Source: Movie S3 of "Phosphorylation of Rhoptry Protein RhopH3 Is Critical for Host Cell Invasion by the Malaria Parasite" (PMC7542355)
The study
The authors use CRISPR-Cas9 to change serine 804 of RhopH3, a site phosphorylated in the parasite, to alanine, which cannot be phosphorylated. They compare this Plasmodium falciparum line (R3_S804A) with its parent line 3D7 in blood-stage culture and test whether the site matters for the parasite's life in human red blood cells (RBCs).

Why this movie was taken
It is one of two live recordings of R3_S804A parasites (the other is Movie S2); Movie S1 shows 3D7. Purified schizonts, which release merozoites, were mixed with fresh human RBCs on concanavalin A-coated cover glass and filmed at 37°C on a Zeiss Axio Observer. Single greyscale panel, apparently transmitted light with a relief (DIC-like) look; no fluorescent marker is described. 181 frames; frame interval and total duration are not stated. A red scale bar is at lower left, but its value is not clearly legible.

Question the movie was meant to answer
What happens, over time, when a mutant parasite meets an RBC, and how do the parasite and the RBC each behave?

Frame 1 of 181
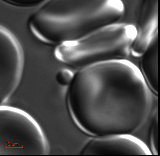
A single free merozoite, the invasive form of *P. falciparum*, sits against the edge of a human RBC, at or just before the start of invasion. It is the small round body about one fifth of the RBC's width, the right proportion for a merozoite; no schizont is in view, so its release happened elsewhere or earlier.

From other work, a merozoite first sticks weakly through its surface proteins, then uses adhesins from its apical organelles to grip harder, often making the RBC membrane buckle and wrap. It turns its apex to the membrane, builds a tight junction from AMA1 and rhoptry neck proteins, and drives itself inside with an actomyosin motor. The RBC often then shrinks into a spiky echinocyte and recovers. RhopH3 is stored in the rhoptries, released around invasion, and later needed for nutrient uptake. The movie asks which of these steps a parasite lacking the serine 804 phosphorylation site can complete.

For now the contacted RBC looks unperturbed: its outline is smooth, its face shows shallow relief, and no pit or wrapping is evident at the contact. Its neighbours, some tilted or edge-on and pressed together, are also free of spikes. The merozoite's apex cannot be resolved, so its orientation is unknown, and touching alone does not prove firm attachment.

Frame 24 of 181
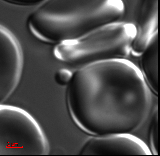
The merozoite keeps its hold on the RBC rim without entering: it remains a full round body outside the cell, jittering by only a fraction of its width around one contact site, and the membrane there shows no clear pit, wrapping or constriction. This persistence makes attachment more likely than a chance touch, though crowding could also hold it in place.

The RBC does not visibly respond. What changes is a second small body over its face, away from the attached merozoite: faint near the far rim at frames 18–19, it lies on the face from frame 20 and shifts by up to about two-thirds of a merozoite width between frames, sharpening and blurring through frame 24. A spike or bulge of the membrane, as in echinocytosis, would stay in place, so this is probably a free merozoite or similar particle moving above or below the cell. A bright notch in the far margin also shifts about between frames 1 and 11 and has smoothed out by frame 16; it may be the same kind of body resting on the rim rather than a dent in the cell. The rim has not shrunk or become spiky, and neighbouring RBCs show no spikes.

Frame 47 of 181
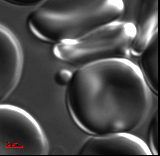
The merozoite stays attached to the RBC rim but does not progress. Its whole round body remains outside, at nearly the same contact point, and the RBC membrane there neither dents nor wraps around it. The parasite's shading and position waver slightly between frames, as expected of a body tethered at a small spot and jostled by Brownian motion. This probably reflects adhesion without strong membrane deformation, though slow reorientation of the apex would look the same at this resolution. In other work, successful invasion correlates with strong deformation of the RBC beforehand [PMC4344246].

The RBC shows no sign of echinocytosis: its margin stays smooth and its size steady. The second body is still over its face at frames 26–27 and has faded by 28. Similar blurred spots then show in the medium between two neighbouring RBCs (27–34) and at this cell's far rim (28–31), and from frame 43 another crosses from an adjoining RBC onto this cell's margin, where it lies at 47. Several small bodies, probably free merozoites or debris, are therefore drifting through the field, and none of the spots is a lasting change in the RBC.

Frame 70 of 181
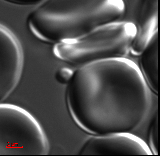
The merozoite remains stalled at attachment: it is still a whole round body outside the RBC, and the membrane beneath it shows no dent, wrapping or constriction. It has crept about a third of its width along the rim toward the cleft with the tilted RBC since the frames just before 47, and its internal shading fluctuates, so it is probably tethered yet free to rock and slide a little. Whether its apex ever faces the membrane cannot be judged.

The contacted RBC keeps its smooth, round outline, with no spikes or shrinkage. The blurred spot wanders over its face from the margin, reaches the far rim at frames 58–60 and is gone by 61–62; a similar spot lies over the RBC beyond that rim by frame 66. This path again fits a drifting particle rather than a bulge of the membrane.

A small bright-and-dark body also moves along the border between the tilted RBC and the RBC behind it, near one end at frames 54–58 and midway along at 67–68, and the border looks stepped wherever it lies. The step is therefore probably the body itself, perhaps another merozoite caught between the cells, rather than bending of the RBC.

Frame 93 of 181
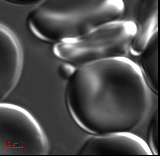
The merozoite is still attached but has not begun to enter. It slides farther along the RBC rim into the mouth of the cleft, closest to the tilted neighbour at frames 80–88, about a quarter of its width beyond its place around frame 70, then eases partly back by frame 93. Its hold therefore lets it roll or slide both ways. By frame 93 its body looks blurred and somewhat tapered toward the contact. It may be pivoting, which could bring its apex to the membrane, but tilting out of focus would look the same. Its body remains outside, and the RBC neither wraps around it nor turns spiky, so tight-junction formation and rhoptry discharge have no visible sign here.

The small body on the tilted RBC's border moves back and forth along it throughout the interval, and the step in the border goes with it, so a mobile particle, possibly another merozoite, remains the best reading. A second blurred spot over that cell's lower face from about frame 86 may be similar.

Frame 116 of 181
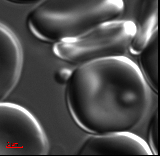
The merozoite still holds the RBC rim without entering, and its grip looks loose. It regains a crisp, rounded profile by frames 105–108, so the taper at frame 93 was not lasting apical alignment. At frames 112–116 it blurs and slips back along the rim, away from the cleft, by roughly a third of its width. Repeated sliding and rocking suggest weak surface tethering rather than a tight junction, which would normally fix the parasite in place. The RBC membrane still shows no sustained pit or wrapping at the contact.

A second small round body comes onto the same RBC's face from the far rim: the rim brightens and thickens locally at frames 99–101, and the body separates from it at 102–103. It then wanders over the face, going in and out of focus, through frame 116. It is not the attached merozoite entering, because that one remains outside. Its wandering and changing focus fit a free merozoite or particle above or below the cell, although one image plane cannot prove this. The RBC stays smooth and unshrunken, with no echinocytosis.

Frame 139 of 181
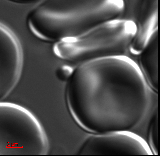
The merozoite is still held at the RBC rim and still outside. By frames 118–120 it has regained the ground it lost toward the cleft, slips back by about a quarter of its width around 125–131, and returns again. Its wandering does not build up over time: since the start it has strayed only about a fifth of its width over any few frames. This confined, reversible motion suits a body rocking on a short, flexible tether better than progressive sliding or gliding. The RBC shows no visible pit or wrapping beneath it and stays smooth and full-sized, so again nothing indicates a junction or echinocytosis. Whether the block lies in apical reorientation, rhoptry discharge or later cannot be told from shape alone, and a single parasite cannot tie it to the S804A change.

The second small body fades over the RBC's face, sharpens near the far margin at frames 126–127, sits on that rim at 128–131 and is gone by 132. This supports a mobile particle, probably a free merozoite, passing over or under the cell. The spot on the tilted RBC only jitters along its upper edge, so it is probably trapped or weakly held between cells.

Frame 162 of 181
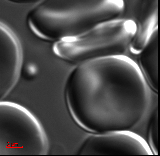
The merozoite lets go of the RBC without invading it. It holds its old contact site, rocking in and out of focus, through frame 147, slides away from the cleft along the rim at 149–151, and by 152 is off that rim, with medium between them. It stays close to the cell at 153–154, is clearly free by 155, and by 162 has nearly reached the RBC across the gap. Its steps grow from about a seventh of its width per frame while held to about half its width once free. These stages fit one parasite slipping, detaching and diffusing off.

This jump in mobility supports the weak, reversible tethering suggested earlier and shows that the RBC had really been restraining it. Release after such a long contact also argues against a completed tight junction, which normally commits a merozoite to its host cell. Diffusion or flow could carry it away; nothing here demands active gliding.

The abandoned RBC keeps a smooth, full-sized outline, with no visible scar, internal parasite or echinocytosis. Why attachment failed to mature remains unknown, and wild-type merozoites also sometimes detach, so this event alone cannot be assigned to S804A.

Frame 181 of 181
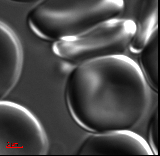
The merozoite wanders back to the RBC it had left, and the recording ends with it touching that cell, still uninvaded. It meets the RBC across the gap only briefly: it overlaps that cell's edge at frame 164, is off it by 165 and is out in the medium by 166–167. It then crosses unevenly, passing near the tip of the tilted RBC around 169–173 and going in and out of focus. At frames 180–181 it lies, blurred, against the original rim at the cleft, close to its old site. Its path spreads with time about as a random walk would, with no sustained direction, so diffusion through a narrow space can explain both departure and return; a long, unseen tether is possible, but directed motility is not needed. A blurred contact in the last two frames cannot establish renewed adhesion.

The frame 162 release was therefore not a lasting departure. The RBC remains smooth and full-sized to the end, with no visible wrapping, internal parasite or echinocytosis. This mutant shows repeated contact without productive invasion, but the step that fails, and whether S804A causes it, need comparison across many parasites with 3D7.

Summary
A merozoite must turn reversible contact with an RBC into a committed junction. In other work it adheres, deforms the membrane, aligns its apex, releases rhoptry proteins, builds the tight junction and enters by actomyosin force. Here one R3_S804A merozoite shows only the reversible part. No frame interval is given, so times are frame numbers. The merozoite is already at the RBC rim at frame 1 and stays a whole body outside the cell through frame 147. Within that period it rocks and shifts along the rim, creeping toward the cleft beside the tilted RBC to its closest point at 80–88, slipping back at 112–117 and 125–131 and returning each time, as expected of a loose tether. It slides along the rim at 149–151, is off it by 152 and clearly free by 155. It meets the edge of the RBC across the gap briefly at 164, wanders back, and touches its original RBC again at 180–181, out of focus. Other small bodies, probably free merozoites or debris, cross this RBC and its neighbours; none enters visibly. The RBC stays smooth and full-sized throughout, with no lasting pit, wrapping or spikes.

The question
The movie answers the question partly. It shows clearly that this mutant merozoite makes long contact (frames 1–147), detaches (149–155) and touches the RBC again (180–181) without entering. It also shows that the RBC neither visibly wraps the parasite nor becomes an echinocyte; frames 1, 47, 93, 139 and 181 show the same smooth outline. In the 3D7 recording (Movie S1), by contrast, a target RBC is indented as released bodies reach it (frames 15–19), apparently holds a round parasite inside its margin by about 75–100, and contracts and turns spiky from about 218 to 256. Movie S2 shows mutant merozoites repeatedly touching RBCs with no entry that can be made out, though one RBC there is already spiky at its first frame. This places the visible arrest here before entry, probably at or before stable junction formation, and fits other work in which truncating RhopH3 substantially reduces invasion [PMC5365315]. It does not show whether apical alignment, rhoptry discharge or another step failed, since the apex and secretion are invisible. One merozoite, even beside one 3D7 example, cannot assign the failure to S804A; wild-type merozoites also fail, and age after egress is unknown.

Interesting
1. The merozoite is restrained yet loose: while attached it moves about a seventh of its width per frame and its wandering levels off at about a fifth of its width, whereas once free it moves about half its width per frame and its spread keeps growing. This could mean a few flexible surface bonds without strong adhesin engagement. I am fairly confident of loose tethering, not of its molecules. In other work pre-invasion lasts about 9–13 seconds [PMC4344246]; if the free movement here is ordinary diffusion, this contact probably lasted longer, perhaps tens of seconds to a minute or two, but that is a rough guess. Optical-tweezer detachment forces, which fall when some EBA and RH adhesins are disrupted [PMC11449297], compared in mutant and 3D7, would test it.

2. The RBC stays smooth despite prolonged contact. Merozoites whose motor is blocked can still trigger echinocytosis without invading, whereas heparin-blocked contacts do not [PMC4344246], so its absence could mean that discharge never occurred. Confidence is low: echinocytosis does not follow every invasion, small or out-of-plane deformations could be missed, and the merozoite may have been spent. Calcium-dye imaging of RBCs, with rhoptry-secretion assays in cytochalasin D-arrested merozoites of known age, would test it.

3. The released merozoite meets another RBC without sticking, then returns near its old site (164–181). Its path spreads about as a random walk would, so chance diffusion is likeliest; a long tether or a sticky site left on the membrane is speculative. Three-dimensional tracking of many detached merozoites against a diffusion model, with surface-labelled parasites to reveal residue, would distinguish these.

